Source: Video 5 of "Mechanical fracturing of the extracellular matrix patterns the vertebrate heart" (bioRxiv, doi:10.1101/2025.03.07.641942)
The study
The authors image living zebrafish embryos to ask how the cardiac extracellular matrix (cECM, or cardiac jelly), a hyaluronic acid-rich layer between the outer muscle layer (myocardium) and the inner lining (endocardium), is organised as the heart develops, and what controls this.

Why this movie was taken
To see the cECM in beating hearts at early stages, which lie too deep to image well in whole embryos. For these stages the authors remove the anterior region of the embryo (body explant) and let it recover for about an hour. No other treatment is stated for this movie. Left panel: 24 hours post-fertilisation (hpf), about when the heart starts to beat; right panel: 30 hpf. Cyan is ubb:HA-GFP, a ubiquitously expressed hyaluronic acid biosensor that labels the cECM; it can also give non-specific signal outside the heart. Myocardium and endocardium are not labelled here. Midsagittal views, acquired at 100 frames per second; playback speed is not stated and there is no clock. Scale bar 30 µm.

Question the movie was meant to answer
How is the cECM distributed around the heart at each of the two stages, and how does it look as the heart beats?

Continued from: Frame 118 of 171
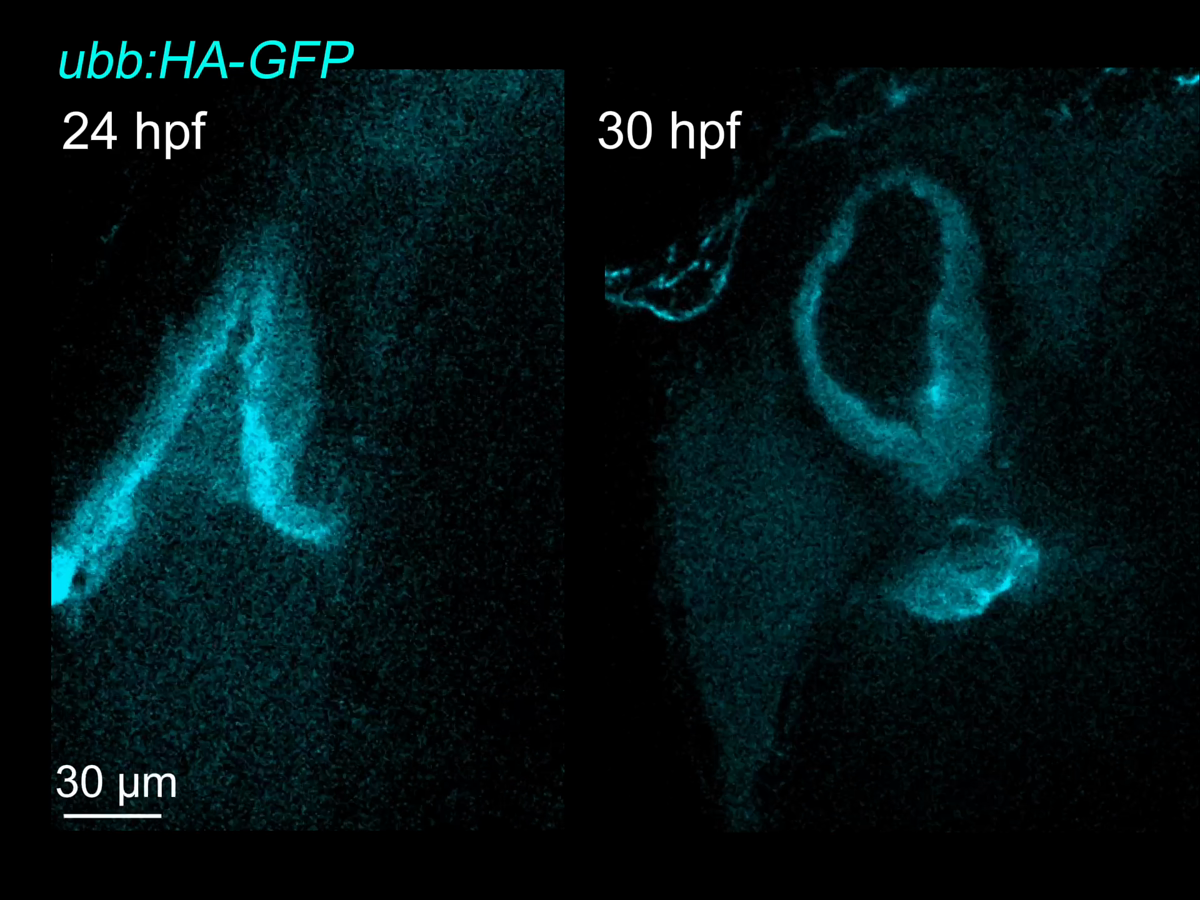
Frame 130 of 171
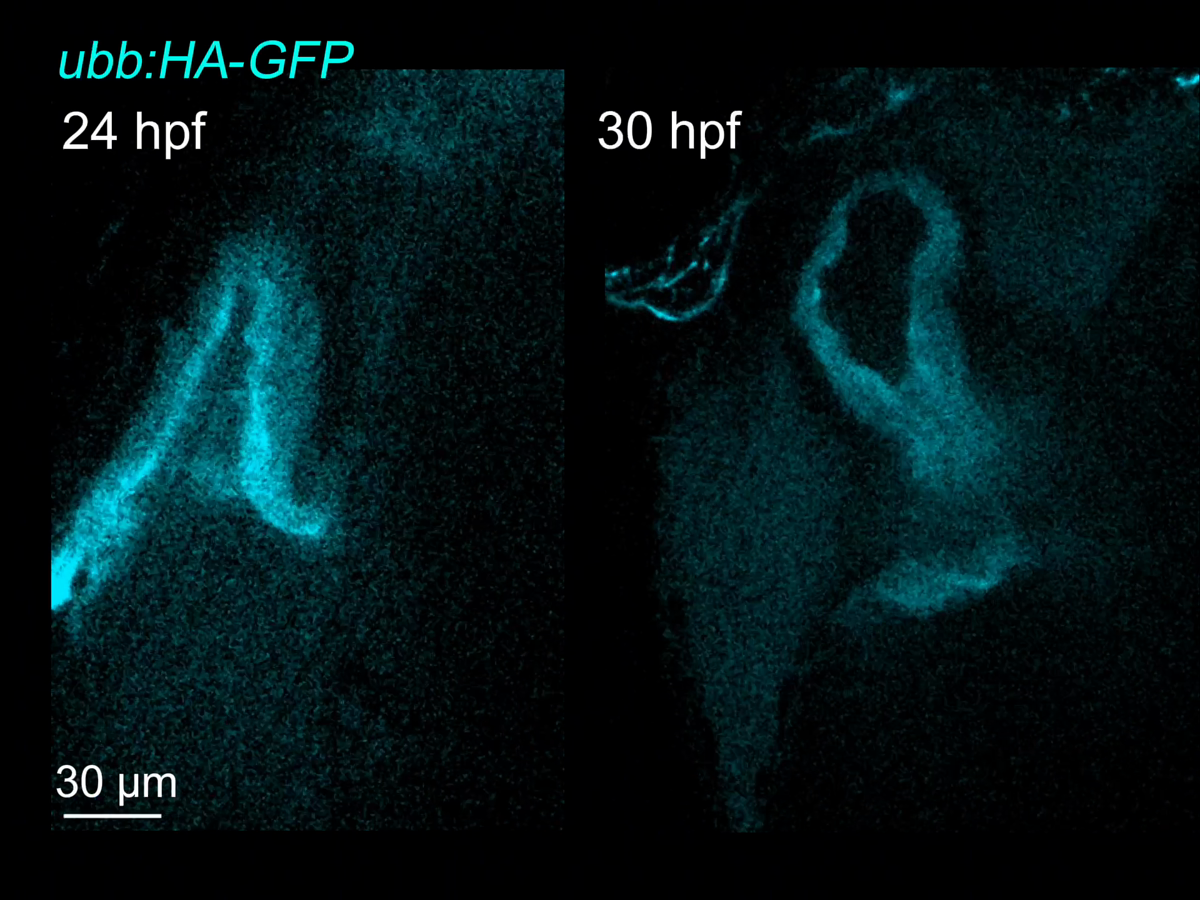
At 30 hpf, contraction starts from the thick-walled end, in a further replay of the one recorded beat, so it is not independent evidence for a fixed activation site. The dense HA focus on the thick wall dims and is replaced by a rounded bulge that meets the opposite wall's jelly, sealing that end of the lumen. The two layers then blend into a broad, diffuse fan. The focus was therefore probably a transient fold rather than a lasting HA deposit, unless it left the plane. Existing jelly seems to act as a compressible cushion here, helping a small wall movement close the lumen locally, as described for chick heart tubes, where jelly serves as a passive filler (PMC6463132). The lumen shortens by about 15 µm and narrows by nearly 10 µm, while its far end remains open. The neighbouring patch loses its folds early, before the fan spreads, fitting an adjoining chamber that relaxes as this one contracts; movement through the plane remains possible.

At 24 hpf, the tapered end relaxes last, its seam reopening into a slit beneath the rounded cap. The wide end remains open, so contraction has not visibly begun there.

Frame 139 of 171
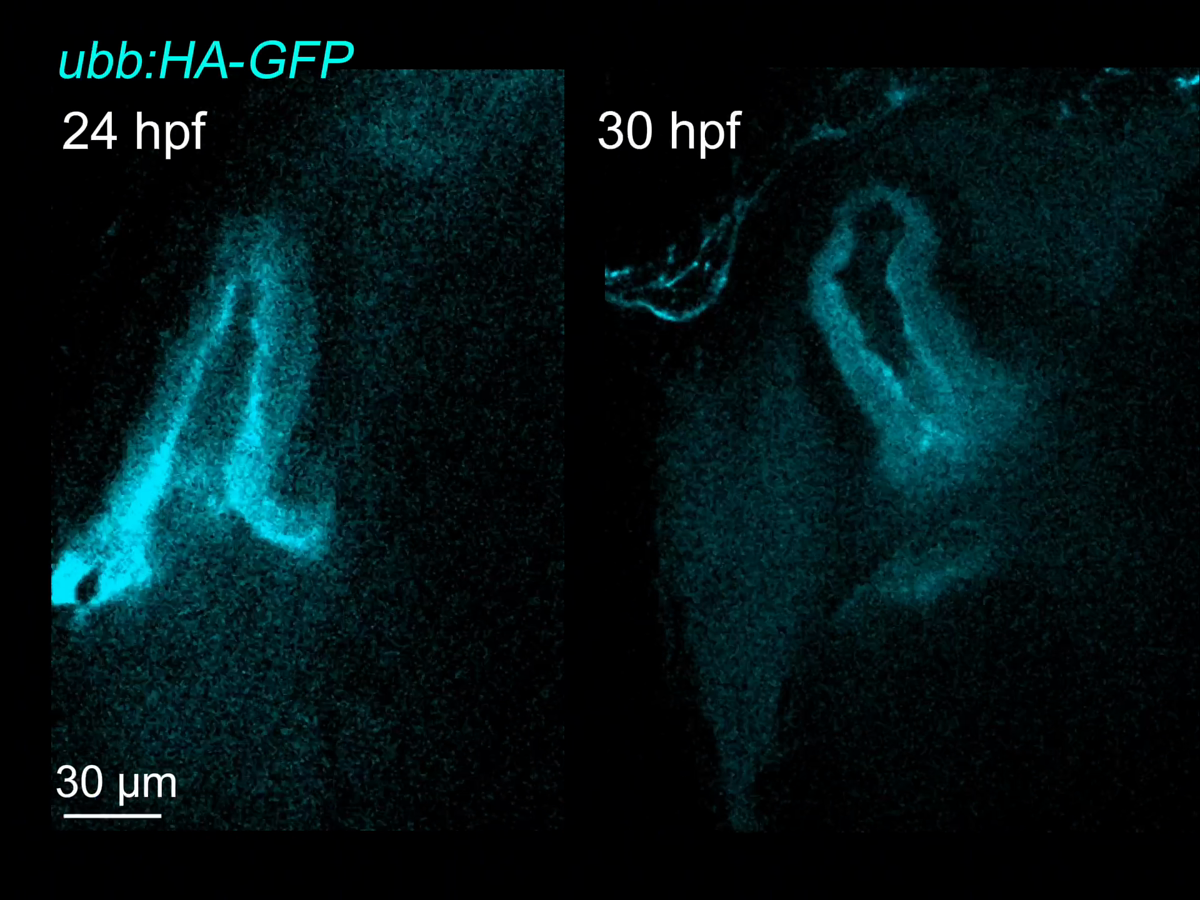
At 24 hpf, contraction starts at the wide end as the recording returns once more to its opening images. The limb beside the HA-rich corner thickens and bows inward, narrowing the gap to the opposite limb from roughly 25 to 16 µm, while the HA bridge between them brightens. The space beyond widens only slightly and the tapered end barely moves, so the squeeze is still local. Because the same beat is being replayed, the equal spacing of onsets reflects the loop and says nothing about pacemaker regularity.

At 30 hpf, contraction spreads from the thick-walled end through the chamber. The lumen narrows from about 26 to 13 µm, and the outer border moves inward too, as expected from myocardial shortening. The thin wall's jelly thickens from about 9-12 to 13-15 µm, as it should if a fixed amount of matrix surrounds a smaller perimeter. Both inner margins become indented, probably as the endocardium buckles, and converge on a dense HA spot, probably packed or folded matrix. The neighbouring patch dims and thins, consistent with either relaxation or movement out of the plane.

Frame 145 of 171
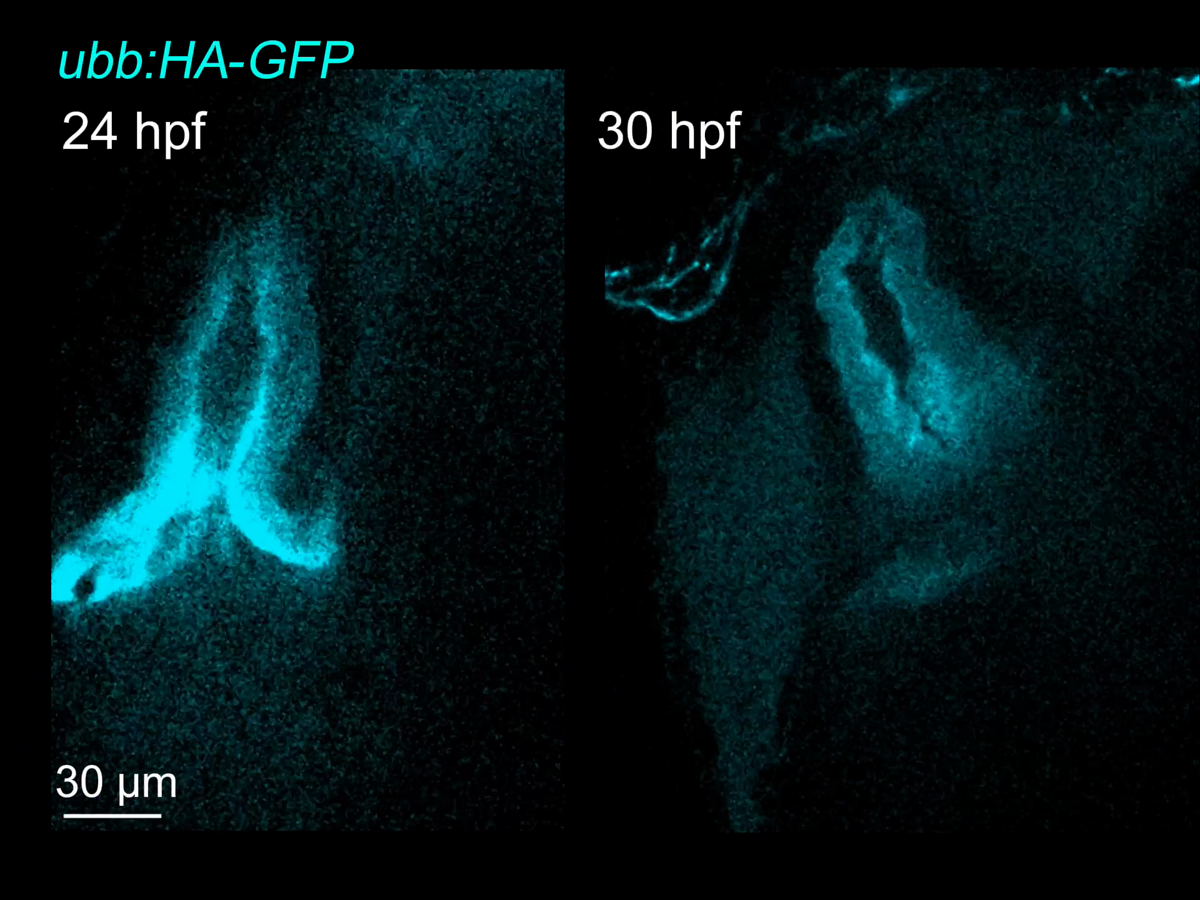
At 24 hpf, contraction closes the tube's wide end. The HA-rich limb bulges inward and the HA bridge fills the remaining gap of about 15 µm until the jelly bands meet. The opposite limb's outer border also moves inward by several micrometres, so myocardial shortening is driving closure, not the jelly swelling alone. Just beyond, the pocket widens by a few micrometres to about 16-20 µm, and it begins widening before the waist seals. Narrowing alone may therefore raise enough pressure to push fluid onward, although tube rotation could also widen this section.

At 30 hpf, late contraction reaches the chamber's far end. The lumen retreats there by 15 to 20 µm while the outer border barely moves, so packed jelly probably takes up the space. The jagged cleft opens where the dense HA spot lay, in the same step. The thick-walled end may therefore be relaxing while the far end still contracts, though a swing through the plane remains possible. These are replayed images, so the sequence rests on one beat in each heart.

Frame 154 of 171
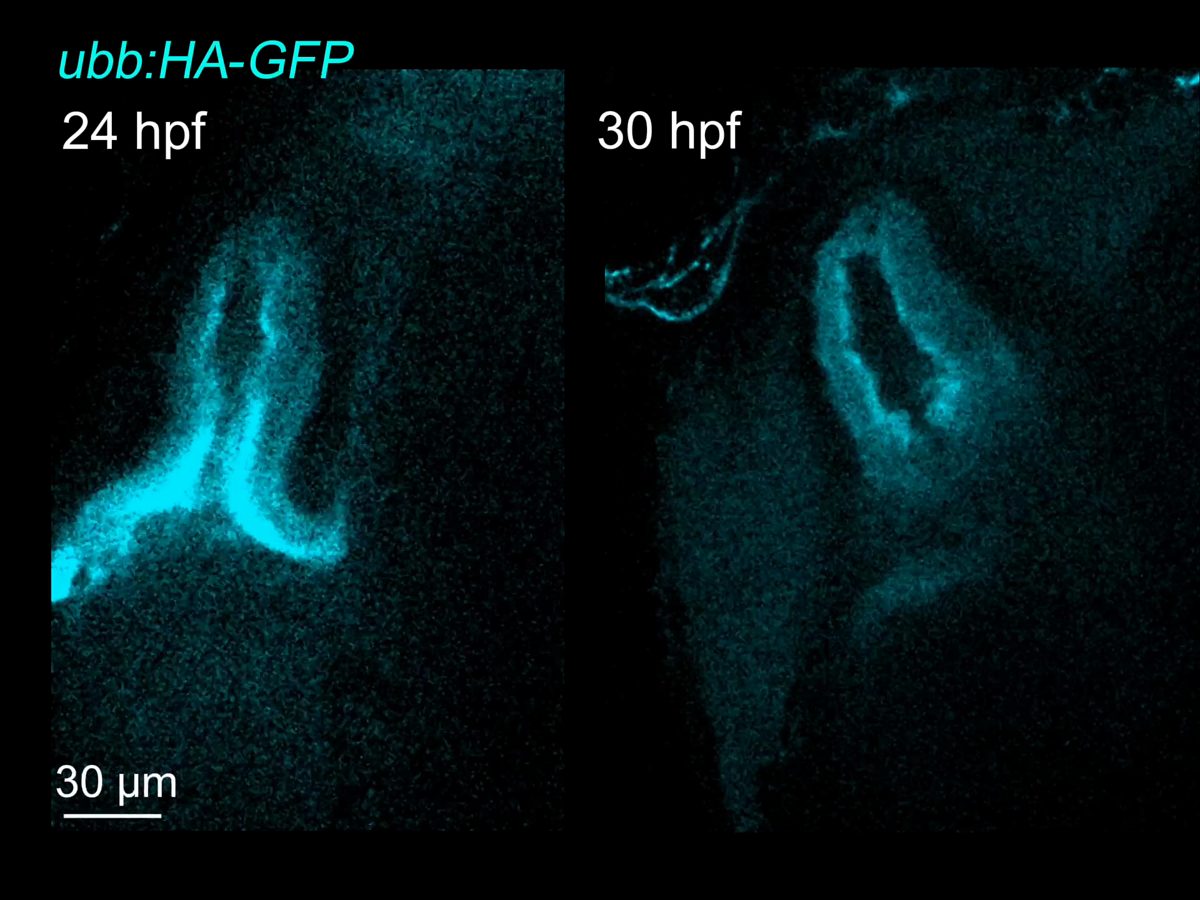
At 24 hpf, the squeeze moves from the waist into the middle of the tube, and the wide end then starts to relax. The zone where the jelly bands meet first lengthens toward the tapered end, closing the pocket from its near side by roughly 15 µm while the far slit stays open. Only then does the hazy HA seam at the waist fade to a narrow, darker gap; the limb beside the HA-rich corner becomes less bunched but is still thick and frayed. Closure that advances and is followed by release supports a travelling wave, although jelly leaving the plane could also clear the seam.

At 30 hpf, the chamber turns to relaxation. Its lumen widens by about half, and the cleft grows into an opening at the thick-walled end, while the far end hardly moves. The outer border also barely shifts, so early filling probably redistributes packed jelly before the wall expands much. The neighbouring patch stays dim and begins to bend. This is the same beat seen before, so it cannot tell coupling from tugging.

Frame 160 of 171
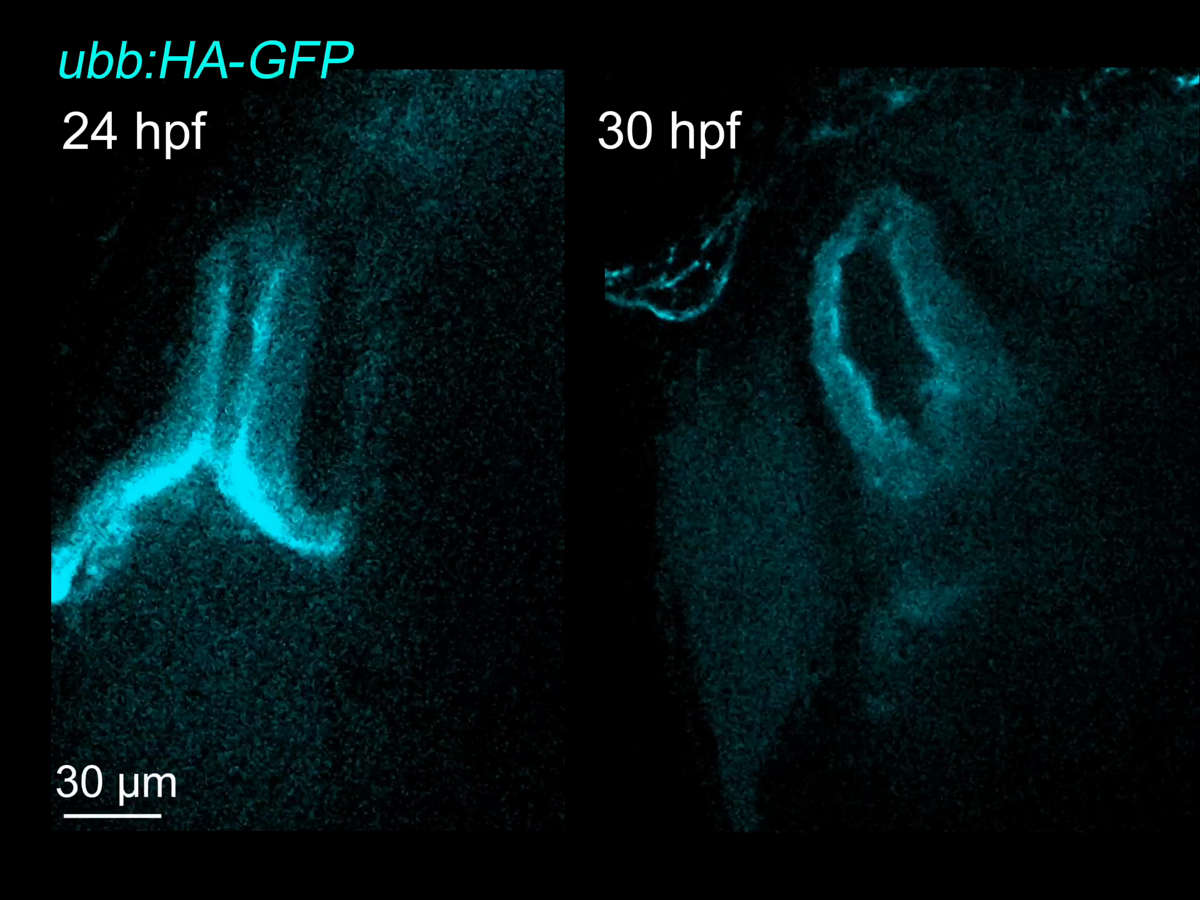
At 24 hpf, the wide end relaxes while the squeeze moves farther along the tube. The limb beside the HA-rich corner, thick and frayed at first, thins and smooths as the waist becomes a clear gap. Both limbs then straighten and splay into a funnel, while the pocket beyond narrows from about 13 to 9 µm and its cap fades. Opening behind and narrowing ahead favour a travelling wave, with some tilt possible.

At 30 hpf, the chamber keeps relaxing and probably refilling. Its lumen widens by nearly half and its inner folds smooth as the endocardium presumably unbuckles. The outer border along the thin wall barely moves, while the jelly there thins by about 2 µm, so redistribution of jelly makes room for the lumen before the wall expands much. Jelly elasticity may aid this recoil, as proposed for chick heart tubes (PMC6463132). HA-rich folds beside the thick-walled opening blur and dim. The neighbouring patch bends into a clear hook, then fades, probably partly through movement out of the plane.

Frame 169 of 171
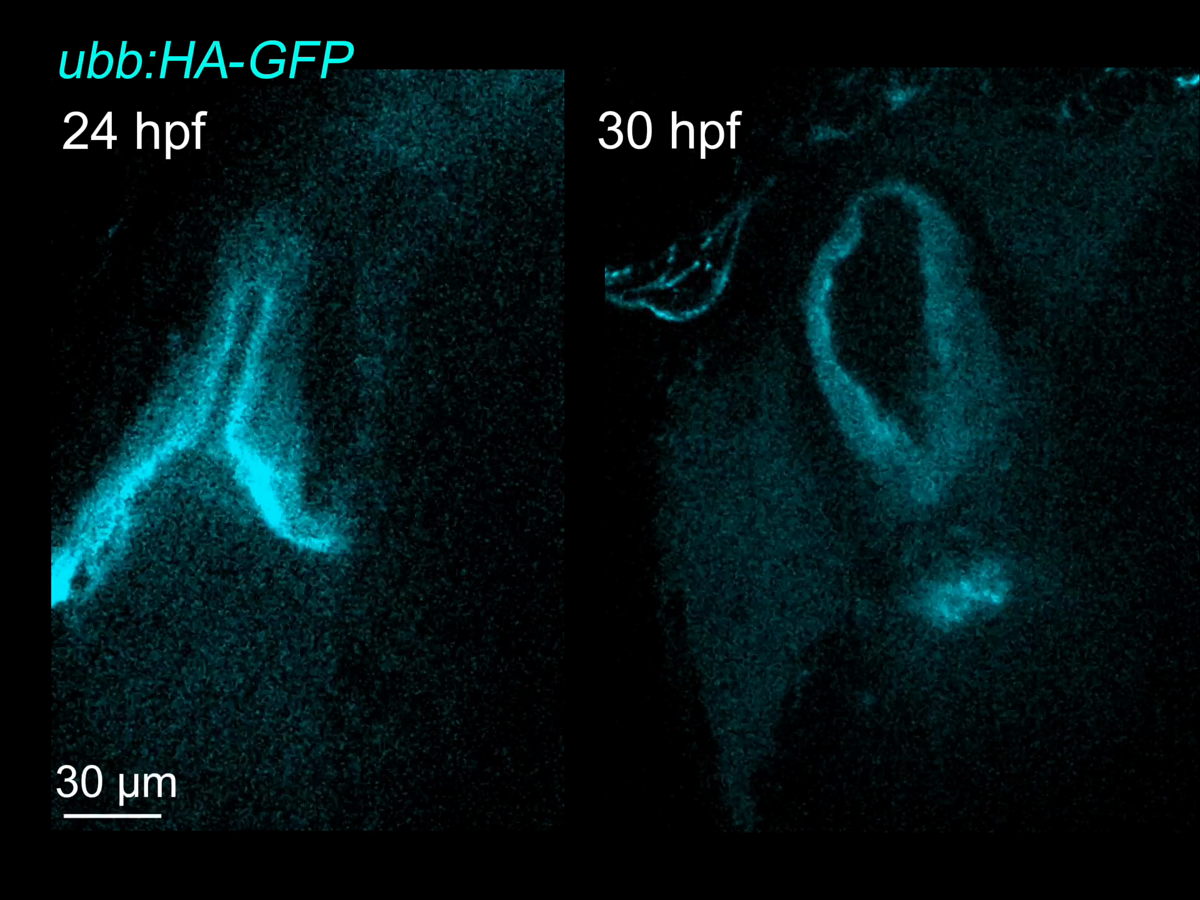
At 30 hpf, the chamber keeps relaxing and probably refilling. Its lumen widens by about 10 µm and pushes some 13-16 µm back into the far end, where the jelly cap thins to a few micrometres although the outer border hardly moves. Jelly redistribution, perhaps with some plane shift, therefore accounts for much of this filling. As the layer stretches, its unevenness returns: a thick opposite wall, a thin wall of about 9 µm, and an abrupt step to a thicker pad near the far end. The opening at the thick-walled end narrows to a pointed tip while the neighbouring patch condenses stepwise into a bright mass. This fits an adjoining chamber contracting as this one fills, though a swinging heart remains possible.

At 24 hpf, the wide end stays open and its limbs straighten, while the slit ahead narrows slightly and its far tip retreats about 10 µm, consistent with the wave nearing the tapered end. Only one beat of each heart has been recorded and replayed. Within it, HA-rich jelly lines both hearts continuously and deforms reversibly, but slow loss or damage accumulating over many beats could not be seen.

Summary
The early heart is a muscular tube whose HA-rich jelly separates myocardium from endocardium and transmits and cushions contraction. Each panel holds one recorded beat that is replayed: frames 1–66, then again from 67 and 133, at 24 hpf; frames 1–57, then again from 58 and 115, at 30 hpf. Apparent later beats are copies and show nothing about reproducibility, and heart rate cannot be read from the loops.

At 24 hpf, jelly bands line a tapered tube. The squeeze starts at the wide, probably inflow, end (frame 7), and the bands meet at a waist (13). The pocket beyond widens, then narrows as the wide end reopens (25–46), and the tapered end relaxes last (58–66). This order suggests a peristaltic wave.

At 30 hpf, a sleeve of jelly surrounds a wider chamber. Contraction starts at the thick-walled end; the lumen shrinks from about 33 µm wide to a slit of about 8 µm (34) and refills to about 27 µm by 55. The sudden final change at 57–58 and 114–115 is the replay join.

Within this beat the jelly bunches and stretches reversibly. HA synthesis is too slow to explain this, although movement through the plane contributes. Whether matrix is lost or damaged over many beats cannot be judged.

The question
The movie answers the question for one plane of one heart per stage. At 24 hpf, the jelly is fairly even: about 16 µm thick along one limb and 23 µm along the other, varying by roughly 10–15% around those means, with its brightest signal toward the wide end (frames 1, 58). At 30 hpf, it encircles the chamber but is patchy: about 3–6 µm over part of the far end, a pad of about 10 µm, 7–8 µm along the thin wall, and 10 to more than 20 µm along the opposite wall (1, 4). The thick–thin difference is visible when the chamber is squeezed and when it is filled (25, 52), so contraction alone does not create it. During contraction the thin wall's jelly nearly doubles to 12–15 µm and fills space given up by the lumen (34); it thins again on filling (52). In chick heart tubes jelly is likewise described as a filler that helps occlude the lumen and as an elastic aid to reopening (PMC6463132). Three-dimensional distribution, chamber identity and the change over time within one heart remain unresolved.

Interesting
1. At 30 hpf, the thin wall's jelly changes thickness in abrupt steps (frames 1, 52), unlike the even bands at 24 hpf. Local tearing or thinning under cyclic stretch could do this; so could regional production, since jelly is already thicker on the left and in the future atrium at 26 hpf (PMC8752364). The steps are clear, their cause is not. Test by following one heart from 24 to 30 hpf in volume, with and without beating.

2. At 24 hpf, HA-GFP is brightest in a core of about 8–11 µm along the luminal edge of each band and fainter outside, even near rest (1, 58). HA may be more compact near the endocardium, or the faint zone may be out-of-plane jelly or non-specific signal. Test with layer markers, a second HA probe and hyaluronidase.

3. At 30 hpf, the lumen's far end moves 15–20 µm while the outer border there shifts only a few micrometres (25–34, 46–55). Jelly may redistribute and amplify lumen closure. I am moderately sure. Test by measuring jelly volume in four dimensions with both tissue layers labelled, before and after partial HA digestion.

4. The neighbouring patch is dense when the 30 hpf chamber is full (1) and dim when it empties (25–40). It may be an adjoining chamber beating out of phase, but one beat cannot exclude tugging or swinging. Test with calcium and chamber markers over several real beats.

